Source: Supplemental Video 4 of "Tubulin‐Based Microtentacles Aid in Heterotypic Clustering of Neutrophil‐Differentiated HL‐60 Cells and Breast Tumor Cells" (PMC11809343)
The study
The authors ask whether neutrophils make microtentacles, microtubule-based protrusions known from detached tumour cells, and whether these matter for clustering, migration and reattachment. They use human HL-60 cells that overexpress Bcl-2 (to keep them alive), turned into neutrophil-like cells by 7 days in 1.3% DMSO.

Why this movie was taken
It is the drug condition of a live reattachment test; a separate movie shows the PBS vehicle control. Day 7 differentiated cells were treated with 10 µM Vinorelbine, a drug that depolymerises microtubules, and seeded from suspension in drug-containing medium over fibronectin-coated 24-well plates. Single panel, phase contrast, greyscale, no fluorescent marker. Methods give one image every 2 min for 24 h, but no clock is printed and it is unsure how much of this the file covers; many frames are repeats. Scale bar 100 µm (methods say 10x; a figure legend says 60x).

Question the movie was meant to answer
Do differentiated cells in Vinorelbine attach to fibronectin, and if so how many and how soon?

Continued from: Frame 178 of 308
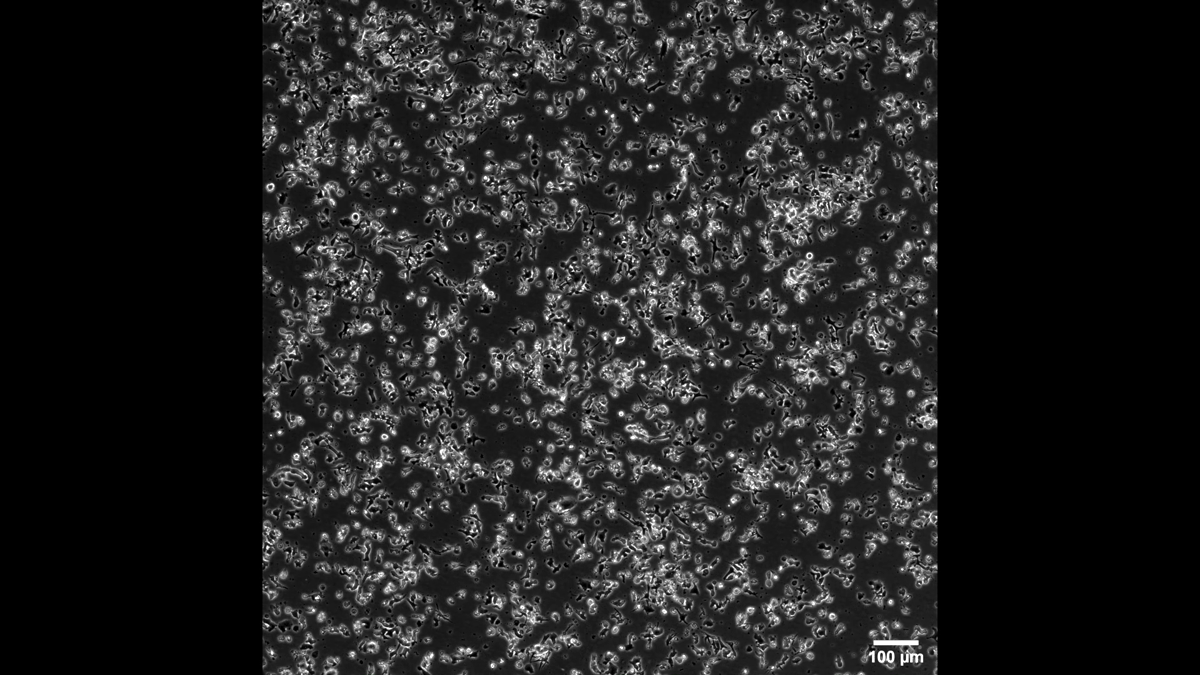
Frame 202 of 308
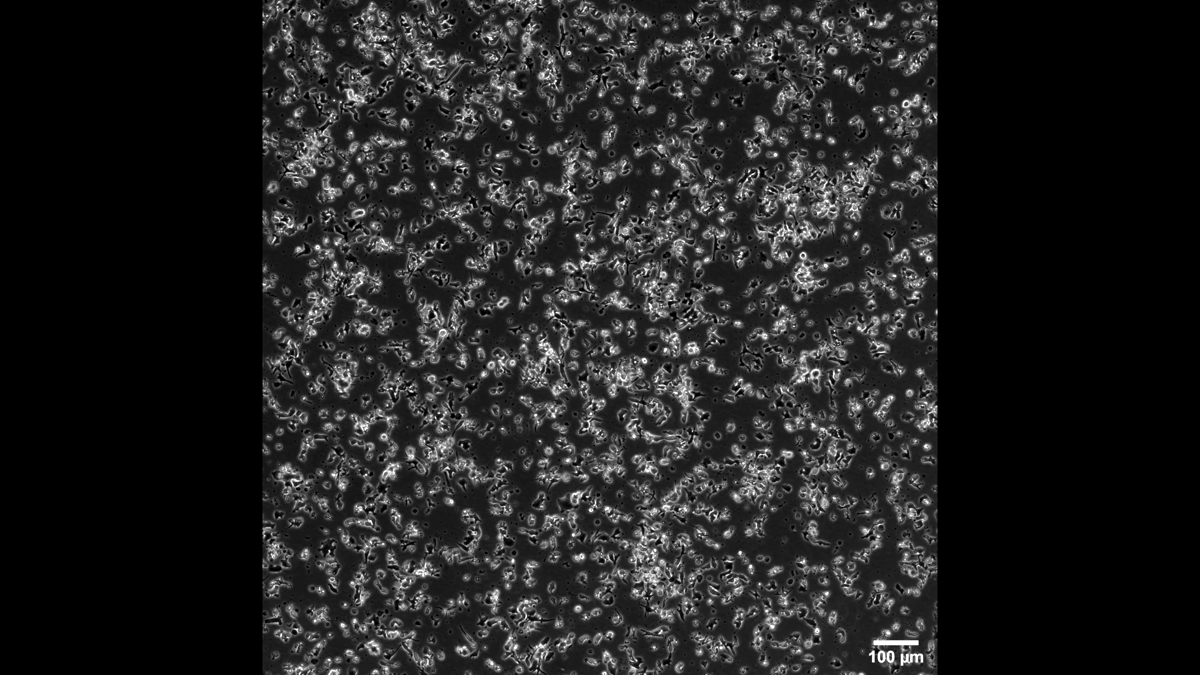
The attached population is holding a dynamic steady state in Vinorelbine: grips on fibronectin persist while cell shapes keep changing, with no clear net gain in spread cells. The horizontal dark cell above centre still keeps its site and length. The tall cell right of mid-field also stays put but loses most of its forked outline and becomes a narrow upright rod. Partial retraction by actomyosin around a retained adhesion would explain this, so at least some dark rods are probably remodelled live cells rather than debris.

Further right, the multi-pronged cell becomes compact by mid-interval, then branches again without leaving its site. Its earlier loss of prongs was therefore reversible, as expected if actin protrusion and contraction alternate over durable integrin contacts.

The long pale cells below centre are no longer recognisable early in the interval, so that association was brief, whereas the upper-right clump remains dense. Clump persistence thus varies locally. Many rounded cells remain, so attachment is still incomplete, and without the PBS control the drug's effect on it cannot be judged.

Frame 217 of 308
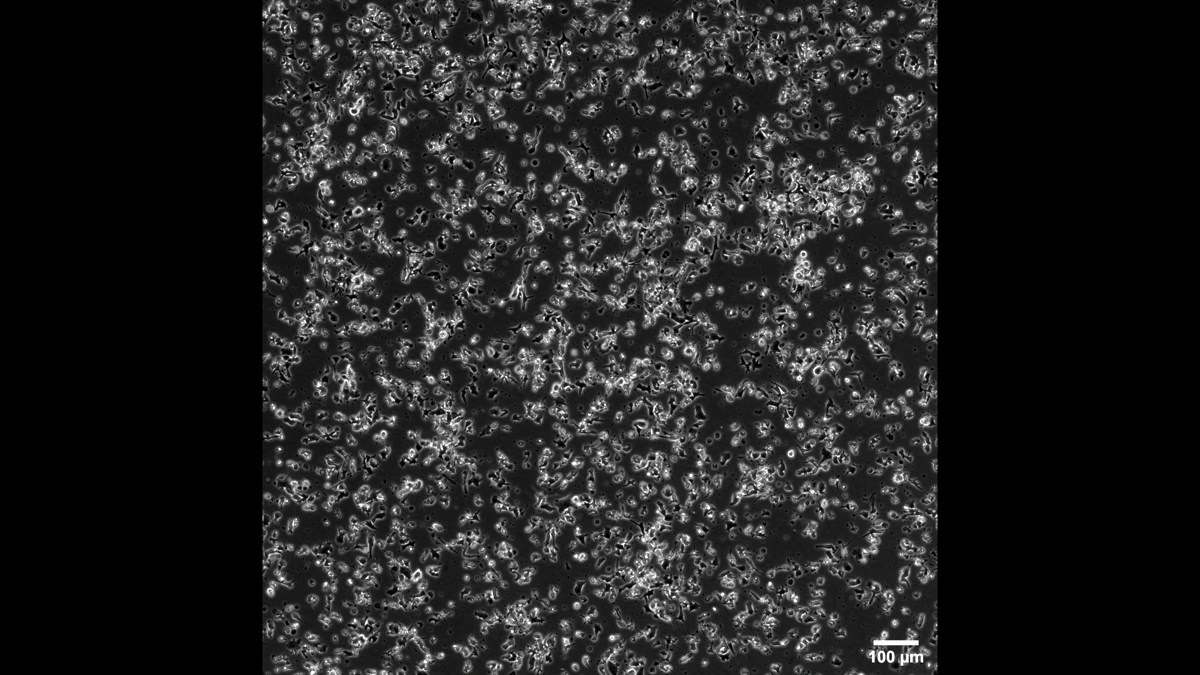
The attached population largely holds its plateau in Vinorelbine, with grips on fibronectin persisting while unanchored cells regroup, but spreading slips slightly: round cells become about a tenth more common and dark, flattened ones slightly fewer. A few cells may be loosening or rounding as others hold. Above centre, the horizontal dark cell still keeps its site. Right of centre, a small group of dark, multi-pronged cells also stays and stands out more clearly as paler neighbours leave, as expected if integrin adhesions outlast cell-cell contacts.

In the lower left, a curved strand of cells lengthens into a column early, then fragments. A horizontal strand below it lasts somewhat longer before it too disperses, and by the end mostly separate cells occupy the former gap. Actin-driven crawling probably contributes, since cells scatter in different directions rather than shifting together; uniform medium drift explains this less well, though individual tracks are not resolvable.

Left of centre, pale elongated cells meet late, while the upper-right clump remains dense. Cell-cell association is therefore still forming as well as failing. Many cells remain rounded or partly spread.

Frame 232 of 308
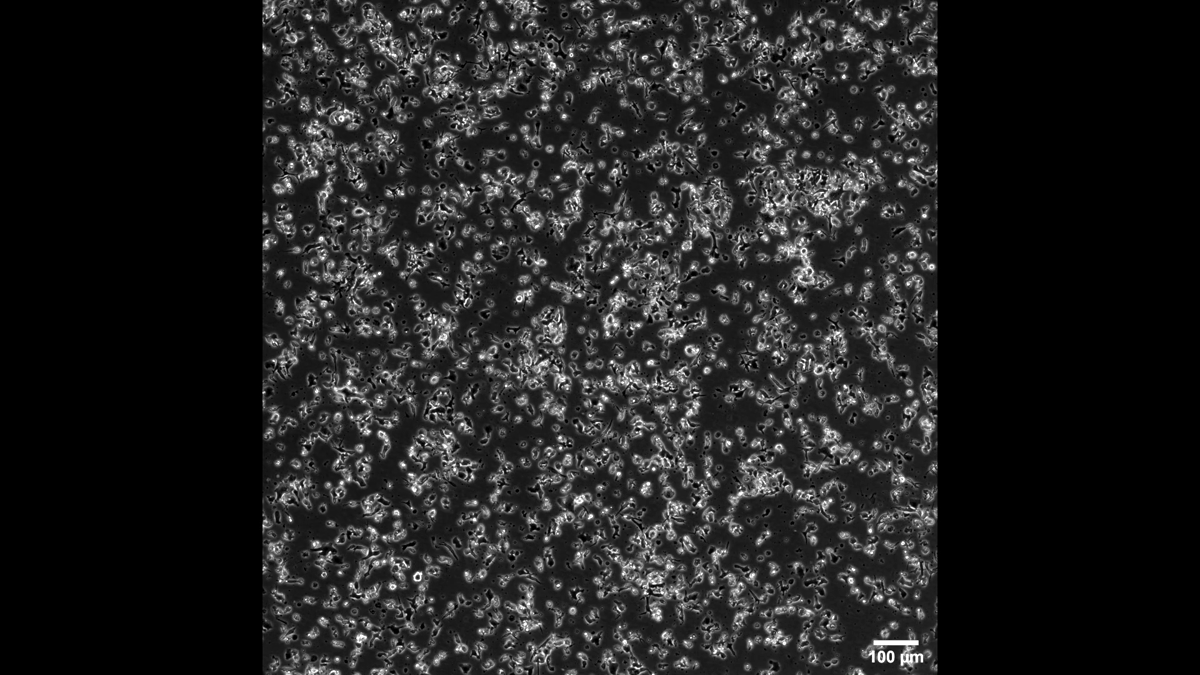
The attached population stays on its plateau in Vinorelbine, with no clear net gain in spread cells, while looser cells keep changing partners. Right of centre, the small group of dark, multi-pronged cells still holds its site, and the horizontal dark cell above centre is also still there. Integrin grips, probably coupled to actin, therefore continue to outlast most cell-cell contacts.

The pale elongated cells that met left of centre have parted early in the interval, so that association was brief. Near the centre, a loose group packs against a long pale strand by mid-interval, then loosens, leaving a compact knot and more open cells below. In the lower left, an upright column forms, breaks up, and gives way to smaller groups, as single cells enter the gap beside it. Crawling with weak, reversible adhesion probably explains this, although individual tracks cannot be followed. The upper-right clump remains dense, perhaps because more of its cells are anchored. Many cells are still rounded or partly spread.

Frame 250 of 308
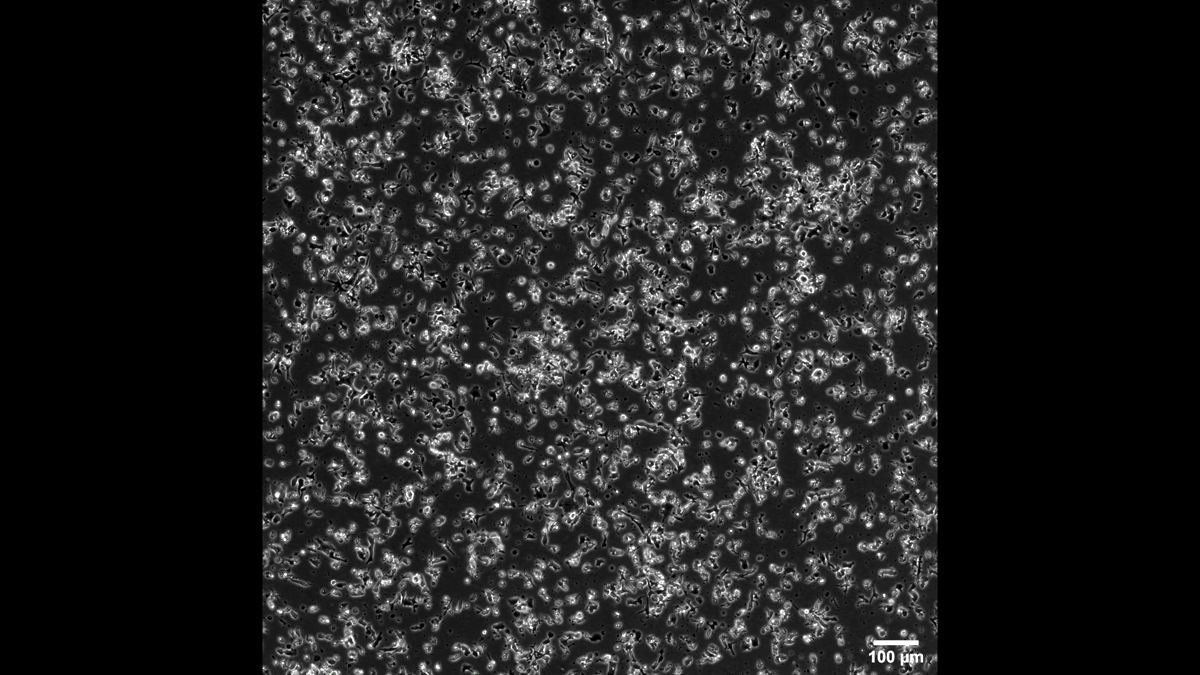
The attached population stays close to its plateau in Vinorelbine, with a small slip: dark, flattened cells become about a tenth fewer, while grips on fibronectin that remain endure as neighbouring cells regroup. Below centre, a branched, phase-dark cell holds its site throughout as pale cells rearrange around it, which again points to durable integrin adhesion.

Left of centre, cells pack into a dense patch early, and most of it survives to the end with a changing outline. Lower down, a short column forms late and gives way to an arch of cells. Crawling and reversible cell-cell contact probably explain both, since nearby cells do not shift together.

Below the patch, a long dark process bows into a curve around mid-interval, then lies nearly straight at the same site through the end. One flexible extension changing shape is the simplest reading. Tension along a stuck tail could straighten it, but neighbours pushing past it could do the same.

In the lower left, one very bright, rounded cell occupies nearly the same spot at the start and end, so my equation of roundness with weak hold was too simple: some rounded cells may be tethered.

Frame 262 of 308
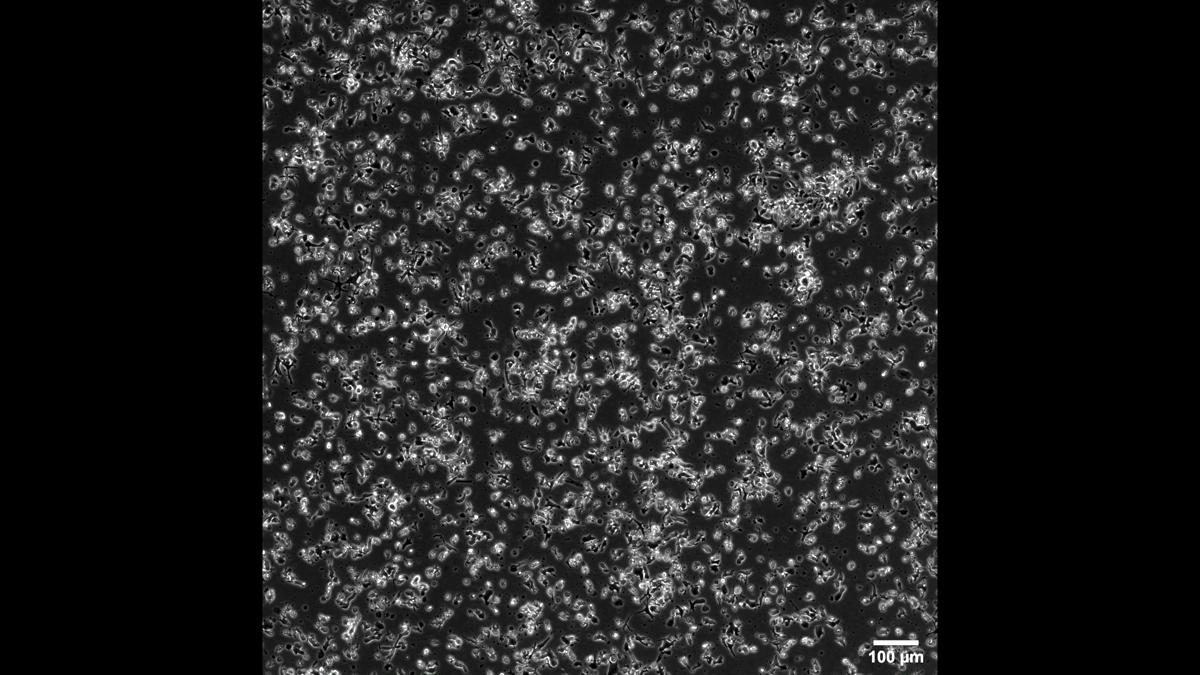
The attached population keeps its plateau in Vinorelbine, with no clear net gain in spreading; cells gripping fibronectin still reshape in place. Beside the dense patch left of centre, an isolated three-cornered cell becomes slender early in the interval and holds that site to the end. Actomyosin contraction over retained integrin contacts would explain this without detachment. Further left, a dark multi-pronged cell also persists.

The patch itself opens gradually and ends as a looser group around dark cells, with a bent dark process at its edge. Nearby, a lower-left group loosens, then regathers into a broader cluster, while smaller columns come and go. Weak contacts between crawling cells probably drive this turnover; the upper-right clump stays dense.

Near the lower centre, one long dark process lasts past mid-interval, then disappears, through retraction, release or cover by other cells. The flexible process below the patch is not lost: it bows around mid-interval, straightens again and is still there at the end, though less of it shows. Bending back and forth without loss argues against simple retraction and fits a pliable extension or stuck tail that neighbours also jostle.

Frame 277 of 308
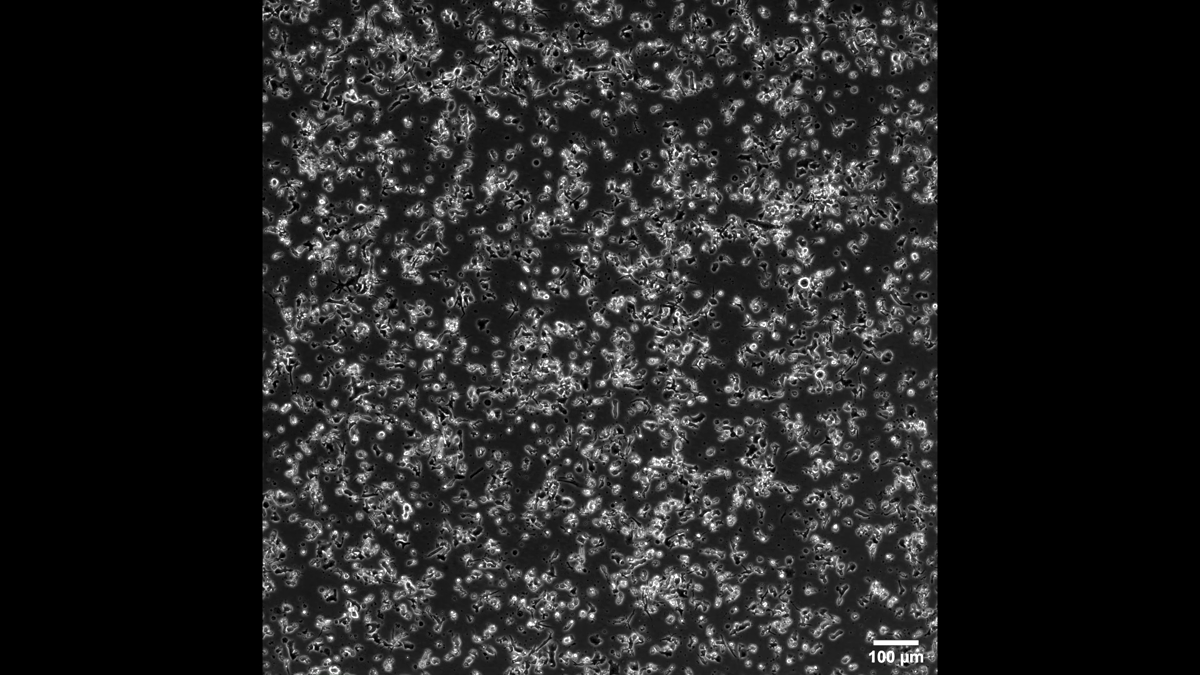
The attached population stays on its plateau in Vinorelbine, with no clear net gain in spreading, and grips on fibronectin again outlast cell groupings. Left of centre, the isolated cell that had become slender broadens again in the later half into a dark, cornered shape without leaving its site. Its contraction was therefore reversible, probably because actin protrusion regained ground over myosin tension on retained integrin contacts. The multi-pronged cell further left also persists.

Nearby in the lower left, a dark rod swings gradually from horizontal to oblique at similar length, while a curved process to its right keeps its place. The rod probably turns about a limited attachment, and passive pivoting is as likely as active movement.

Below the upper-right clump, a column of cells disperses, leaving a very bright, rounded cell in place. This supports tethering of some rounded cells, though a dying or swollen cell could look similar. The clump itself ends thinner around a dense core.

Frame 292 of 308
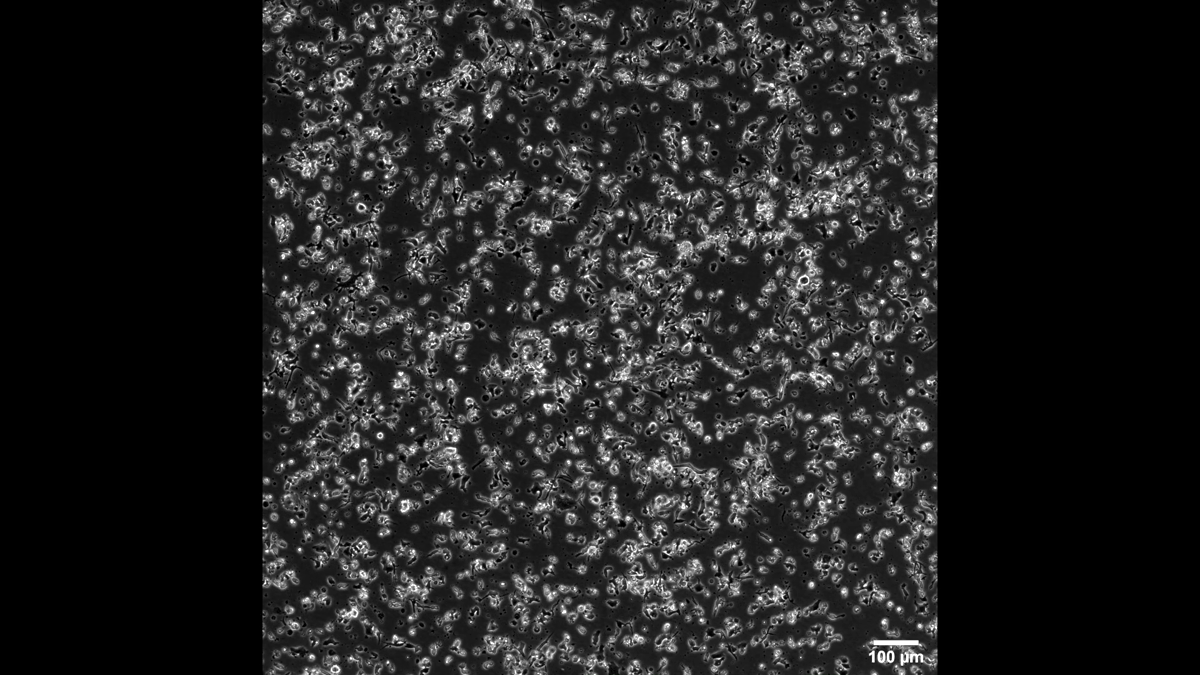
The attached population keeps its plateau in Vinorelbine, with no clear net gain in spreading, while cell-cell cohesion strengthens locally. Below and left of the upper-right clump, cells pack early into a compact, rounded cluster that holds its site to the end, joined to the clump by an uneven strand of cells. Strong leukocyte-leukocyte contact, perhaps through β2 integrins, with actomyosin pulling around an anchored core could explain this; the gap beneath stays mostly empty. Such clusters can therefore last longer here than the transient central one did.

Left of centre, the loosened patch regathers late into a ring-like group, and thin chains appear right of centre near the end, so crawling cells are still exchanging partners.

The dark cornered cell and the multi-pronged cell further left keep their sites, as expected from durable integrin grips. The very bright, rounded cell below the clump also stays while neighbours come and go, which again supports tethering without spreading, although its viability is unknown.

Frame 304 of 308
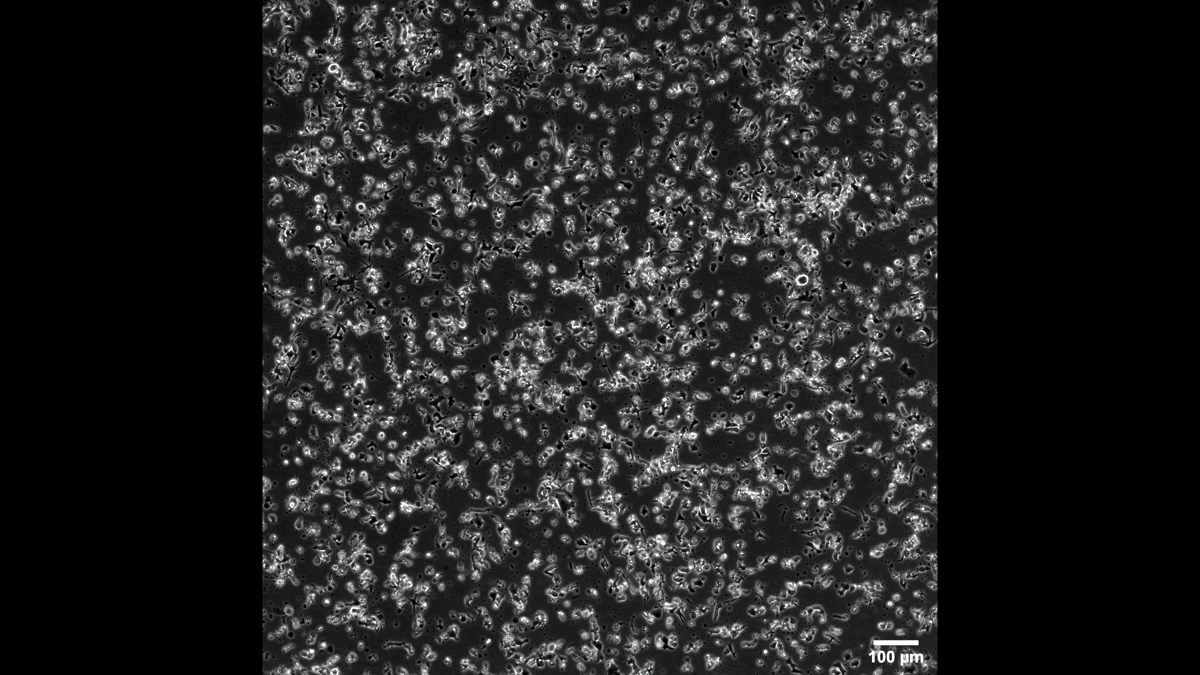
The attached population stays on its plateau in Vinorelbine, with no clear net gain in spreading, while weakly joined cells swap partners again. The thin chains right of centre break up early and do not re-form, leaving scattered single cells. Just above centre, by contrast, a loose group gathers gradually into a denser knot around dark cells. Crawling with reversible contacts, some of them held by anchored cells, probably explains both. The ring-like group left of centre fills in and ends as an uneven patch.

Substrate grip is steadier. Far left, the dark multi-pronged cell holds its site with prongs radiating, as expected from integrin-actin adhesion, and the very bright, rounded cell below the upper-right clump has barely moved. Near the centre, a thin, straight dark process appears early and remains at the end, so some extensions outlast these chains; whether it is a protrusion or a trapped tail is unclear. Many cells remain rounded, so attachment is still incomplete.

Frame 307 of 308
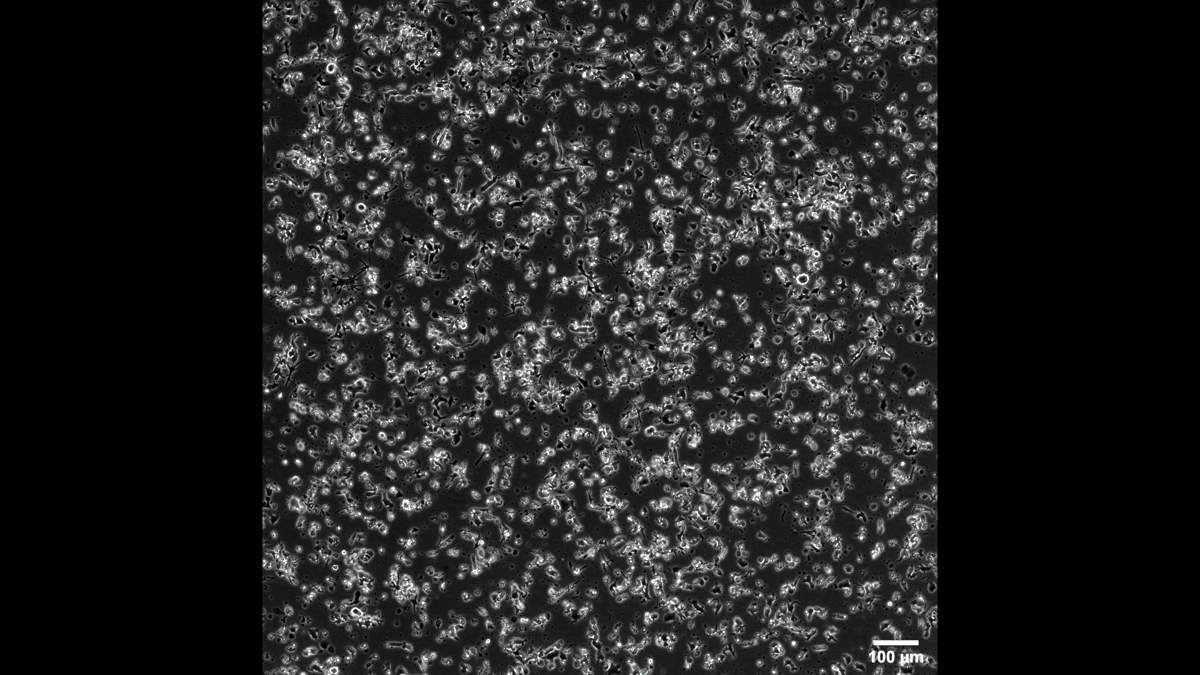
Adhesion to fibronectin ends this record on a long plateau in Vinorelbine, with grips kept and weak cell-cell links still changing, and no clear net gain in spreading. The far-left multi-pronged cell, the thin dark process near the centre and the very bright, rounded cell below the upper-right clump all keep their places. Below and right of centre, a horizontal strand disperses into separate cells, while dark cells just above it remain as a cornered group. Durable integrin contacts with actin remodelling probably hold the latter, whereas crawling cells leave the strand. The picture changes in one step, so the order of these events cannot be read.

Overall, many differentiated cells do attach, gradually and incompletely, with some apparently anchored from the start. The area of dark, flattened cells is now roughly a tenth below its peak near frame 200, and round cells are somewhat commoner again, so a little of the spreading was not kept. Intact microtubules are probably not essential for holding fibronectin, although drug action is not shown here.

